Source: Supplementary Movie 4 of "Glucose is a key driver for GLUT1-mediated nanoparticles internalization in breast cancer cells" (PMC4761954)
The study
The authors make cobalt ferrite nanoparticles coated with glucose or its fluorescent analogue 2-NBDG, give them to two human breast cancer cell lines, MDA-MB-231 (mesenchymal-like) and MCF7 (epithelial-like), and compare uptake. They also test the particles as local heaters under an infrared laser.

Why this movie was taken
It is one of the laser-heating trials. Live MDA-MB-231 cells, in a co-culture that also contains MCF7, were given 2-NBDG-coated nanoparticles. A continuous 1064 nm laser, which cells absorb little and the particles absorb more, is focused through a 60x water objective on particles in a selected cell (spot about 4 µm²). Single greyscale panel, no fluorescence colours. The clock (min:s) runs from 00:00 to 04:29 over 200 frames; the printed laser power is 1 mW at the start and 15 mW at the end. Scale bar 20 µm. The frames do not label cell type, particles or laser position; the bright spot in the first frame is not explained.

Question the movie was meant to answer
Does laser irradiation of the nanoparticles affect the cell, and if so how and when?

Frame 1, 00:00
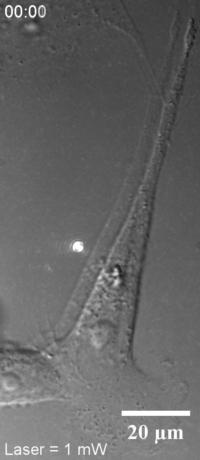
The main cell is polarised like a crawling cell and apparently healthy before any strong heating. It has the stretched, front-to-back shape expected of MDA-MB-231, although nothing in the frame labels its type. A thin, spread lamella at one end grips the substrate, and a tapering process tens of micrometres long runs from the other. In such cells, actin polymerisation pushes the lamella forward, while myosin tension and adhesions keep the body taut and microtubules support long processes. The contrast comes from refractive-index gradients, so the granular cytoplasm between the process and the probable nucleus is organelles and vesicles. One compact, high-contrast cluster there may be endosomes or lysosomes packed with nanoparticles. In MCF7 cells, other magnetic nanoparticles enter by endocytosis and end up in endosomes and lysosomes near the nucleus (PMC4403785); sugar-coat recognition may help here.

The experiment asks whether particles turning infrared light into local heat can damage membranes, vesicles or cytoskeleton while sparing the surroundings. The intense ringed spot lies about 9 µm outside the cell's edge and is probably the laser focus, not yet on its target; the faint second outline between them looks like a blended image of the same cell. At 1 mW the cell's edges are smooth and continuous, with no blebs or rounding, and the neighbouring cell also remains spread: this is the baseline.

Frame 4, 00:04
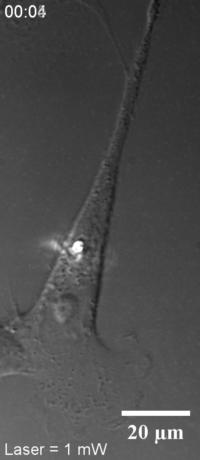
The cell has not crawled. It is carried bodily across a fixed bright spot, process, probable nucleus and lamella shifting together by about 13 µm in a few seconds, far too fast for migration. This is stage movement, and the spot holding its place identifies it as the laser focus, now on the compact perinuclear cluster.

By 00:04 a hazy flare has appeared from the cluster to just beyond the nearby cell edge. It is probably laser light scattered by the dense cluster, which fits packed nanoparticles but does not prove it; a small membrane disturbance or expelled material is possible. Heat spreads over micrometres in well under a millisecond, so any warming is already established, yet the cell stays taut and spread, without obvious blebs or retraction. At 1 mW, any heating is evidently too mild or too brief to collapse it.

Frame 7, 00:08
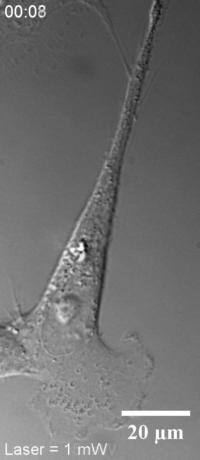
The cell has come through this first low-power exposure without visible injury. Its long process stays taut, the lamella keeps its thin, lightly ruffled margin, and there are no blebs, rounding or retraction. The focal glare and the flare beside it disappear together while the cell edge there remains smooth, so the flare was almost certainly scattered laser light, not expelled material or a membrane disturbance. The perinuclear cluster remains compact and in place, so no gross vesicle rupture or dispersal is visible, although small leaks would not show. Whether the beam is off or only filtered from the camera is unclear, since the label still reads 1 mW.

Lamp brightness and contrast have also risen, revealing rather than creating the vesicles in the lamella and a smooth arc below the body I called the nucleus. That arc is probably the nuclear envelope, making the smaller body a prominent nucleolus inside a larger, intact nucleus.

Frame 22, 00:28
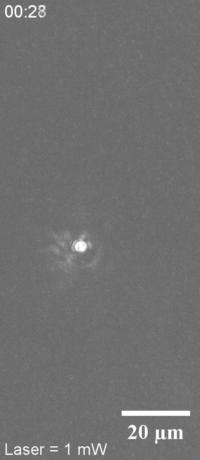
The cell tolerates its first stronger exposure, about 17 seconds labelled 15 mW, without visible collapse. From about 00:09 to 00:26 its process stays taut, its lamella remains spread and its nuclear outline smooth, with no blebs. The tip of the process does begin to slip toward the body, by less than about 1 µm, so a few of its adhesions may be yielding to actomyosin tension; so small a creep is also what a crawling cell's tail does unprovoked. The lamella's vesicles keep shifting by a micrometre or so relative to one another, so its cytoplasm is still fluid; motor transport and thermal jostling probably both contribute. The cluster stays compact, so its contents have not visibly dispersed. Any heating is probably still local or sublethal, but membrane leakage or protein damage could precede a shape change.

At 00:28 the cell has not vanished or lysed: the transmitted lamp is evidently off, and a 1 mW check shows the focus still where the cluster lay, with scattered light around it. The missing focal glare at 15 mW suggests a filter hid the beam, and probably explains its disappearance at 00:08 too, although the frames cannot confirm delivery.

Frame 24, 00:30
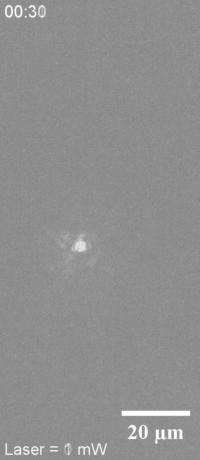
The cell's condition cannot be judged over these two seconds, because with the transmitted lamp off only structures that scatter the 1 mW beam show up. Those structures appear to hold their places: flecks extend about 10 µm to one side of the focus, and a faint curved edge lies about 6 µm away on the other. The flecks are probably vesicles and other granular cytoplasm. The edge may be part of the nuclear envelope, although a diffraction ring around the focus could look similar. The lasting pattern argues against large-scale movement or vaporisation around the cluster during this check, but says nothing about membrane leakage or the distant process.

At 00:30 the focus and its scatter dim together as the power label blends from 1 to what looks like 0 mW, so the beam is being switched off, not losing its target. Heat would leave so small a spot almost at once. Any later change during a beam-off period would therefore be the cell's delayed response, such as membrane leakage, ion imbalance or cytoskeletal contraction.

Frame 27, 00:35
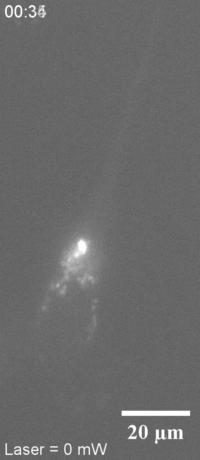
The cell still holds its probable particle cargo in separate compartments after the first 15 mW exposure. With the laser labelled 0 mW, the signal is no longer scattered beam light; it is most likely fluorescence from 2-NBDG, although autofluorescence could contribute and no channel is named. The brightest source, about 5 µm long, sits where the laser was aimed, strengthening the case that the perinuclear cluster is packed with nanoparticles. Smaller puncta, probably endosomes or lysosomes, run from it along both sides of a dark oval, the expected position of a nucleus excluding this cargo.

The pattern appears within about three seconds without visibly spreading, so the rise is a change of illumination, not uptake or release. Faint glow, perhaps cytosolic dye or autofluorescence, marks the long process but fades toward its end, so the process has not collapsed, while a few micrometres of retraction at the tip could not be seen here. The distinct puncta argue against wholesale vesicle rupture, but without a fluorescence image from before heating, partial leakage cannot be excluded.

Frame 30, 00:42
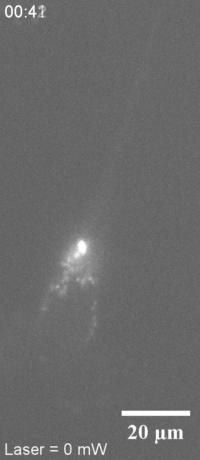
The cell shows no delayed collapse of its cargo compartments during these seven seconds with the laser off. The main cluster and the smaller puncta beside the probable nucleus keep their arrangement, with only slight shifts, about a micrometre or less, within the small groups. In other cells, perinuclear lysosomes often jiggle in place between short motor-driven runs, so this quiet is compatible with healthy tethering. Without earlier fluorescence, though, heat-slowed transport cannot be excluded.

The oval between the puncta stays dark. Free 2-NBDG is small enough to pass through nuclear pores, so a large release from the vesicles should have raised the signal there. Its absence argues against a continuing large leak, although intact particles might stay outside the nucleus and the saturated cluster could hide modest losses. Faint glow still marks the long process, so it has not collapsed, but the glow fades before the tip and cannot exclude a slow retraction; blebs or subtle membrane damage would also be hard to see in this view.

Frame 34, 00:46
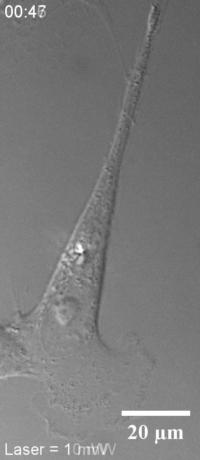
The cell has come through the first 15 mW exposure and about 12 seconds without the laser with its architecture intact, but its rear is slowly slipping. With transmitted light back, the process is still straight and taut, yet its tip lies almost 2 µm nearer the body than at 00:08, and at least half of that was drawn in since 00:26, when the beam was off or at 1 mW. Adhesions at the tip are probably giving way to actomyosin tension, and this creep does not need continuing heat. The lamella stays spread and the margins smooth, without obvious blebs, swelling or rounding, so any membrane leak was too small or well repaired to cause gross swelling. Later injury, such as protein damage or apoptosis, remains possible.

The fluorescence can now be matched to anatomy. Its brightest source coincides with the process-side body of the dense cluster, the puncta with granular cytoplasm, and the dark oval with the region around the prominent nucleolus. This strengthens the reading of vesicular cargo beside an intact nucleus.

A brief 1 mW check puts the focus within about 1 µm of that brightest body, which remains compact afterward. The blended label is changing to about 10 mW, so this is probably the baseline for another exposure.

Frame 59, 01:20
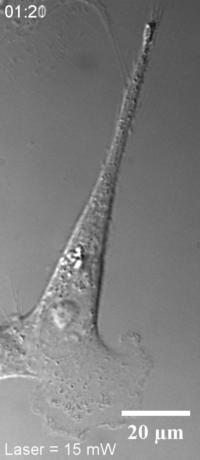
The cell retracts its long process faster. The tip draws about 4 µm toward the body over these 34 seconds (about 0.12 µm/s), progressively rather than in one snap, while the cluster and nucleus shift about 1 µm the other way, toward the lamella. The tip holds still until about 00:51 and starts moving a few seconds after the label steps from 10 to 15 mW, a suggestive timing, but it had already been creeping in before 00:46, partly with the laser off. The tip becomes a compact, high-contrast knob with fine threads beyond it, probably retraction fibres left on still-attached membrane, so adhesions there are probably giving way to actomyosin tension. The process stays straight, without beading.

The tip is about 70 µm from the cluster, too far for heat from so small a focus, so direct thermal damage there is unlikely. Heating might raise contractility through calcium or Rho signalling, but a crawling cell also retracts its tail normally, and there is no unirradiated control here.

At the target, the cluster stays compact, the nuclear outline intact and the lamella spread and ruffling, with no blebs.

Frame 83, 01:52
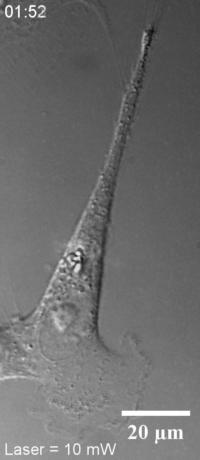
The cell keeps drawing in its long process, but more slowly: the tip moves about 2 µm in 32 seconds, after roughly 4 µm in the previous interval. The cluster and nucleus also move about 1 µm toward the lamella while the junction with the neighbouring cell nearly stays put, so this looks like small movement within the cell, not stage drift. The draw-in of the tail and the forward creep of the cell body are both what myosin tension would produce as tip adhesions yield. Slowing during continued irradiation argues against runaway, heat-driven contraction and fits ordinary tail retraction. However, the creep has also been carrying the cargo away from where the beam was last seen, so weaker heating could equally explain it.

After about a minute labelled 15 mW, the cluster is still compact and the nuclear outline intact, with no blebs or swelling. The lamella's margin shifts only slightly, and its fading at 01:52 reflects dimmer illumination. The label has just stepped down to 10 mW, and faint haze beside the cluster suggests that the frame blends into a beam check.

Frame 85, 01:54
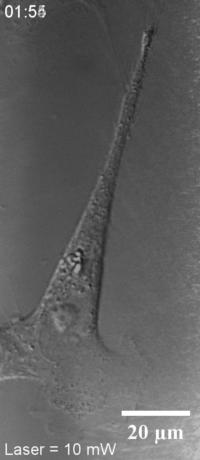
The cell shows no acute reaction over these two seconds: the tip of the long process holds its place, so the slow retraction adds nothing measurable, and the cluster, nuclear outline and neighbouring junction are unchanged. A sudden membrane rupture or vapour bubble at the target would probably have left blebs or a displaced cluster, and neither is seen. The lamella's vesicles remain where they were, so its fading margin is lost contrast, not retraction.

Between the two views, a beam check at 10 mW shows the focus about 5 µm from the middle of the cluster, just beyond its process-side edge. The cell's slow shift toward the lamella, a little over 2 µm since the 00:46 check, has carried its cargo off a beam that has hardly moved. The particles now probably absorb less light, and continued survival is weaker evidence of heat tolerance.

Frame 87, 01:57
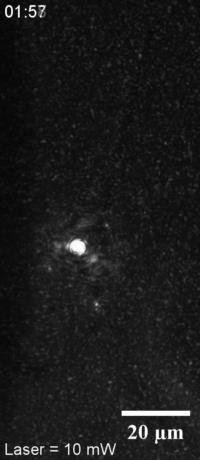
The cell remains stable, without visible acute injury up to the beam check. By 01:56 its nuclear outline and compact cluster are unchanged, the process tip has not measurably retracted further, and no blebs appear. As illumination recovers, the lamella's full ruffled margin and the fine threads beyond the tip show again, confirming that neither had withdrawn.

At 01:57 the lamp is off and the 10 mW focus again lies about 5 µm from the cluster's centre, beyond its process-side edge. A fleck a few micrometres away is probably granular cytoplasm scattering the beam, and a more distant one coincides with the cell's straight margin beside the nucleus, so that edge has probably stayed put. Heating falls off steeply with distance from an absorber, so much of the cargo is probably heated little.

The offset is the cell's own doing: its cytoplasm has crept a little over 2 µm toward the lamella since the laser was last seen on target at 00:46, while the focus has hardly moved. A fixed beam therefore loses its target whenever the cell pulls its contents forward.

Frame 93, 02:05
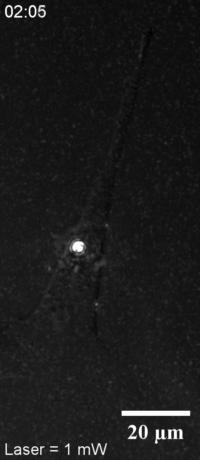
The cell keeps its overall shape as the laser is stepped down from 10 to 5 to 1 mW. As faint transmitted light returns, the long process is still straight and continuous, and both sides of the body taper smoothly into the lamella. There is no gross collapse or rounding, though this dim view could miss small blebs. The process tip lies up to about 0.8 µm nearer the body than at 01:56, so the slow draw-in has probably continued at much the same pace despite the lower power.

The one local change comes while the label still reads 10 mW. Within about two seconds the scattering patch beside the focus reshapes, and its brightest part lies roughly 3 µm farther from the beam, then stays there until the lamp returns. The flecks farther away do not move, so the cell has not shifted as a whole. A small rearrangement of scatterers would alter the interference pattern and brighten one patch as another dims; a vesicle cluster displaced by ordinary transport, local heating or the optical force of a focused 1064 nm beam is also possible. The later fading follows the lower power, so it is not evidence of cargo loss.

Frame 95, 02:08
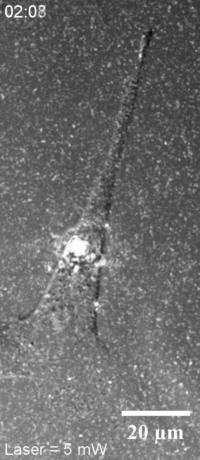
The cell holds its shape as the label steps back up from 1 to 5 mW, and the clearer light settles a doubt from the last note: the long process is straight with its tip in place, and both flanks of the body run into the lamella without obvious large blebs or rounding. The granules a few micrometres from the focus on its lamella side, probably cargo-bearing vesicles and other organelles, keep their arrangement, so nothing has visibly pushed or dispersed them.

The glare over the cluster widens to about 5 µm and turns irregular. That is most likely stronger scatter from a denser patch of cytoplasm saturating the camera, not swelling or a vapour bubble, which should have displaced those neighbours. It hides whatever lies directly beneath, however, and I cannot trace the nuclear envelope here. Three seconds is also too short to reveal delayed injury, so this shows only that the cell has no immediate gross reaction to the step.

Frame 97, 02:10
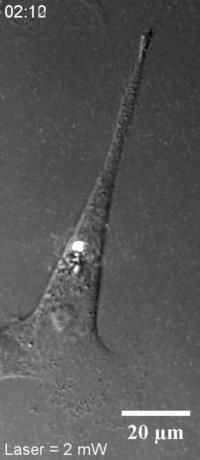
The cell has come through the 5 mW step without visible acute injury. As the label drops to 2 mW and transmitted light returns, both flanks of the body are smooth beneath where the glare lay, with no blebs or swelling. The process tip has not moved, the nucleolus is clear again and the lamella remains spread. The glare shrinks from about 6 to 4 µm without displacing its neighbours, and the bright fleck on the straight margin fades to leave a continuous edge, so both were mostly scattered light rather than a bubble or membrane damage.

The beam and the cargo can now be seen together. The dense granules of the cluster keep their arrangement, centred roughly 5 µm from the focus on its nuclear side, so the main cargo is probably being heated only weakly, although particles hidden under the focus could still absorb. The retained arrangement also makes lasting displacement of the whole cluster around 02:00 unlikely; changed scatter fits that earlier shift better. Delayed injury remains untested.

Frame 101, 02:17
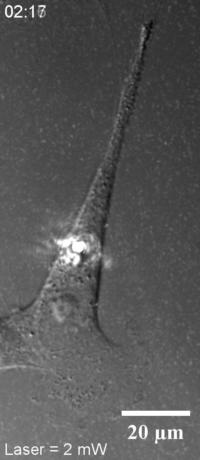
The cell itself has not crawled. The process tip, nucleolus, lamella and junction with its neighbour all shift together by about 2.5 µm between roughly 02:14 and 02:17, while the focus stays fixed. That is stage movement, probably deliberate re-aiming, and it carries the dense granules of the cluster toward the beam, leaving their brightest part about 3-4 µm from the focus instead of 6-7.

The scatter flares into a broad, irregular patch during this shift, with the label still at 2 mW, so its rise most likely reflects denser cytoplasm entering the light, consistent with packed nanoparticles. The cargo probably now absorbs more than it did when the beam missed it. A bubble or ruptured vesicles could also scatter more, but the flanks stay smooth and the nucleolus and surrounding granules keep their arrangement. The haze beyond both margins is probably scattered light, since no bleb is visible there. The cell therefore shows no gross injury at this better-aimed, low dose, although the glare hides the targeted vesicles.

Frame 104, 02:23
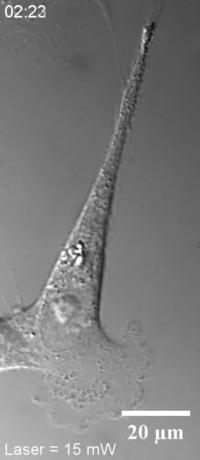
The cell enters its second 15 mW exposure, now with its cargo well aimed again, and shows no gross injury in the first few seconds. With the glare gone, probably filtered out again, the cluster resolves into several distinct, strongly refractive bodies about 1-2 µm across, probably endosomes or lysosomes packed with nanoparticles. They have not fused, burst or scattered. The process-side body, which matches the brightest fluorescent source seen earlier, lies within about 1 µm of where the focus was; the cluster's centre is nearly 3 µm away and its most refractive body about 4 µm. The re-aiming has therefore restored roughly the alignment of 00:46, and much of the glare was the cluster itself scattering light.

The flanks remain smooth, the nuclear outline intact, the lamella widely spread with its ruffled margin, and fine threads still extend beyond the process tip, which has drawn in by half a micrometre at most. Adhesions and cytoskeleton are evidently still carrying load. If the beam is being delivered as labelled, this becomes a fair test of heating, but injury by membrane leakage or protein damage would need longer to show in the cell's shape.

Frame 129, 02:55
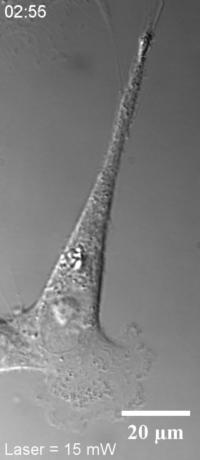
The cell goes on drawing in its long process, and still shows no acute heat injury after about half a minute labelled 15 mW with its cargo re-aimed. The tip comes in by about 3 µm, about 1 µm of it in the first ten seconds, at a nearly even 0.08-0.09 µm/s, leaving longer threads beyond it, probably retraction fibres. The cluster creeps about 1 µm toward the lamella, while the nucleolus moves less and the neighbouring junction holds, so this is movement within the cell. Actomyosin tension is probably pulling the rear in and carrying cytoplasm forward.

The rate is above the roughly 0.05 µm/s seen between 01:20 and 02:17, when the cargo was drifting off the beam or the power was low, but below the 0.12 µm/s from 00:46 to 01:20. A mild effect of irradiation on contractility or adhesion would fit that order; so would the irregular pace of ordinary tail release, and retraction never needed full power to continue.

The cluster's bodies stay distinct, neither bursting nor dispersing, the nuclear outline is intact, and the lamella remains spread without blebs; its slightly fainter margin shows no clear withdrawal.

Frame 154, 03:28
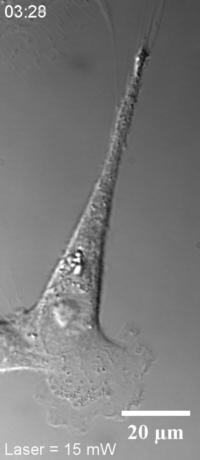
The cell keeps hauling in its long process, faster toward the end, while the heated region shows no acute damage after more than a minute labelled 15 mW. The tip draws in by about 4-5 µm, roughly half of it in the last ten seconds, leaving fine threads stretched beyond it. Adhesions there are probably yielding in turn to steady actomyosin tension, with each loss letting the tip slip sooner. The process stays straight and unbeaded, so its cytoskeleton has not visibly broken down.

The overall rate nearly matches that from 00:46 to 01:20. The quickening comes as the cargo drifts away: by 03:28 the cluster's centre is about 5 µm, and its process-side body 3-4 µm, from where the focus was last seen, as far off as in the 01:57 check. If the beam has stayed put, local heating has probably been falling, which favours self-reinforcing tail release over a direct dose effect, though a delayed or cumulative effect on contractility remains possible.

The cluster creeps about 1.5 µm toward the nucleus, and the granules between them draw into a tighter row as cytoplasm moves forward. Its refractive bodies remain distinct; those nearest the margin look fainter, probably because they tilted or left focus, though cargo loss is possible. The nuclear region stays smooth and the lamella spread, without blebs.

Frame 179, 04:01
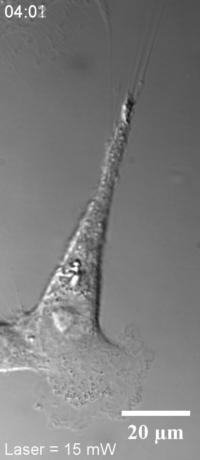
The cell's rear gives way: slow retraction turns into a rapid recoil while the targeted region stays intact. The tip of the long process draws in about 3 µm over the first 17 seconds, then about 11 µm in the next 16, peaking near 1 µm/s before easing slightly. Long threads stay stretched behind it. Adhesions there are probably failing in quick succession, so stored elastic tension and myosin contraction shorten the process; irregular, abrupt retraction of a narrow rear is normal in migrating fibroblasts (PMC10881163). A shoulder where the process meets the body probably holds bunched membrane and cytoplasm.

The pull reaches the cell's interior: the cluster moves about 3 µm toward the lamella and the nucleolus about half that, while the neighbouring junction holds. Cluster bodies near the margin brighten again, favouring tilt over cargo loss.

The brightest cargo had already crept about 4 µm from the last-seen focus before the snap, and is 6-7 µm away at its end. If the beam is fixed, the recoil is not timed to peak heating. A delayed or cumulative effect of the earlier exposure on adhesion or contractility remains possible, but spontaneous detachment explains it as well. No blebs or swelling appear.

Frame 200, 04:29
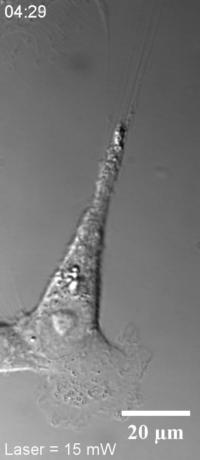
The cell's rear recoil is running down. The process tip draws in about 8 µm, roughly half of it in the first nine seconds, then slows to about 0.1-0.2 µm/s, still trailing long threads. This decay is what a viscoelastic process would do after adhesions release: stored tension spends itself quickly, leaving myosin to shorten the remainder. The process stays straight while its flanks become knobbly, probably with slack membrane and compressed cytoplasm rather than blebs.

The cluster is drawn about 2 µm further toward the nucleus, which moves about 1 µm, so the granules between them crowd the nuclear envelope. A few rounder vesicles, perhaps macropinosomes, stand out in the lamella, but its vesicles are about as many and as large as at the start, so this is no clear stress response. The lamella remains spread.

After about two minutes labelled 15 mW, the cell shows no rupture, rounding or cargo dispersal. Its cargo has crept about 7 µm altogether and sits 8 µm or more from the last-seen focus, so for much of this exposure a fixed beam would have missed it, weakening this as a test of heat tolerance. Tail retraction, the one sustained response, looks ordinary; without a control or later viability test, a heat contribution and delayed death remain open.

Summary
The cell, probably MDA-MB-231, grips with a spread lamella and trails a long process held taut between tip adhesions and actomyosin tension. Its probable nanoparticle cargo sits in vesicles between nucleus and process. The fluorescence view (00:33-00:46), most likely 2-NBDG, is brightest at the process-side part of this cluster, where the laser was aimed, with smaller perinuclear puncta around a dark nuclear region. The process tip begins to creep inward during the first 15 mW exposure (about 00:09-00:26) and has moved almost 2 µm by 00:46, at least half of it with the laser off or at 1 mW. It speeds up to about 0.12 µm/s after the return to 15 mW (00:49), slows to about 0.05 µm/s by 01:52, and continues at about that rate through the 10-to-1 mW steps. After re-aiming (02:14-02:17) and a second long 15 mW exposure from about 02:20, it quickens, markedly from about 03:18, recoils at nearly 1 µm/s before 04:01, then decays by 04:29. The tip travels about 30 µm after 02:17, leaving long threads, probably retraction fibres. The lamella stays spread, and the vesicles show no obvious rupture.

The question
Partly. The movie shows a response during irradiation, but does not prove that heating caused it. The candidate effect is retraction of the long process. For a link: the tip first creeps during the first 15 mW exposure, speeds up within seconds of the second 15 mW period, and is slower while the cargo drifts off the beam or power is low. Against it: retraction continues with the laser off and at 1-2 mW, and the recoil comes after the brightest cargo has crept about 4 µm from the last-seen focus. A delayed or cumulative effect would fit, but so would ordinary tail release. The frames show no acute killing: no blebbing, rounding or bursting. The paper's other laser movies, whose conditions are not labelled here, show what stronger reactions look like: one cell forms a round cavity about 3 µm wide within some nine seconds of stepping to 15 mW, another blebs after about three minutes, a third also draws in its process late in a 15 mW exposure, and a fourth shows no gross change. Delivery under the filtered views, temperature, an identified unirradiated or particle-free control, and later viability are missing.

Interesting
The process fails far from the target. Its tip was about 70 µm from the cluster, so any laser effect there probably needs a cell-wide signal such as calcium or Rho activation, or tension passed through the cytoskeleton. I am confident of the recoil, not of a link to heat. Calcium or RhoA sensors, myosin inhibition, and irradiation of cargo-free cytoplasm would test it.

The cargo moves farther than the nucleus as the rear draws in (about 7 versus 4 µm after 02:17), crowding the granules between them. The nucleus may resist forward flow, with the cargo tethered to contracting cytoplasm. I am fairly sure of the movement and unsure of the mechanism. Tracking labelled lysosomes, microtubules and nucleus, with and without myosin or microtubule drugs, would test it.

The cell takes its cargo out of the beam. The cluster crept a little over 2 µm between 00:46 and 01:57 while the focus stayed nearly fixed, and about 7 µm after re-aiming, so the delivered dose probably fell as the cell contracted. I am sure of the first drift; the second assumes a fixed beam, which the filtered views hide. Tracking the beam onto the cargo, or a temperature-sensitive dye in the vesicles, would test whether dose and retraction are linked.

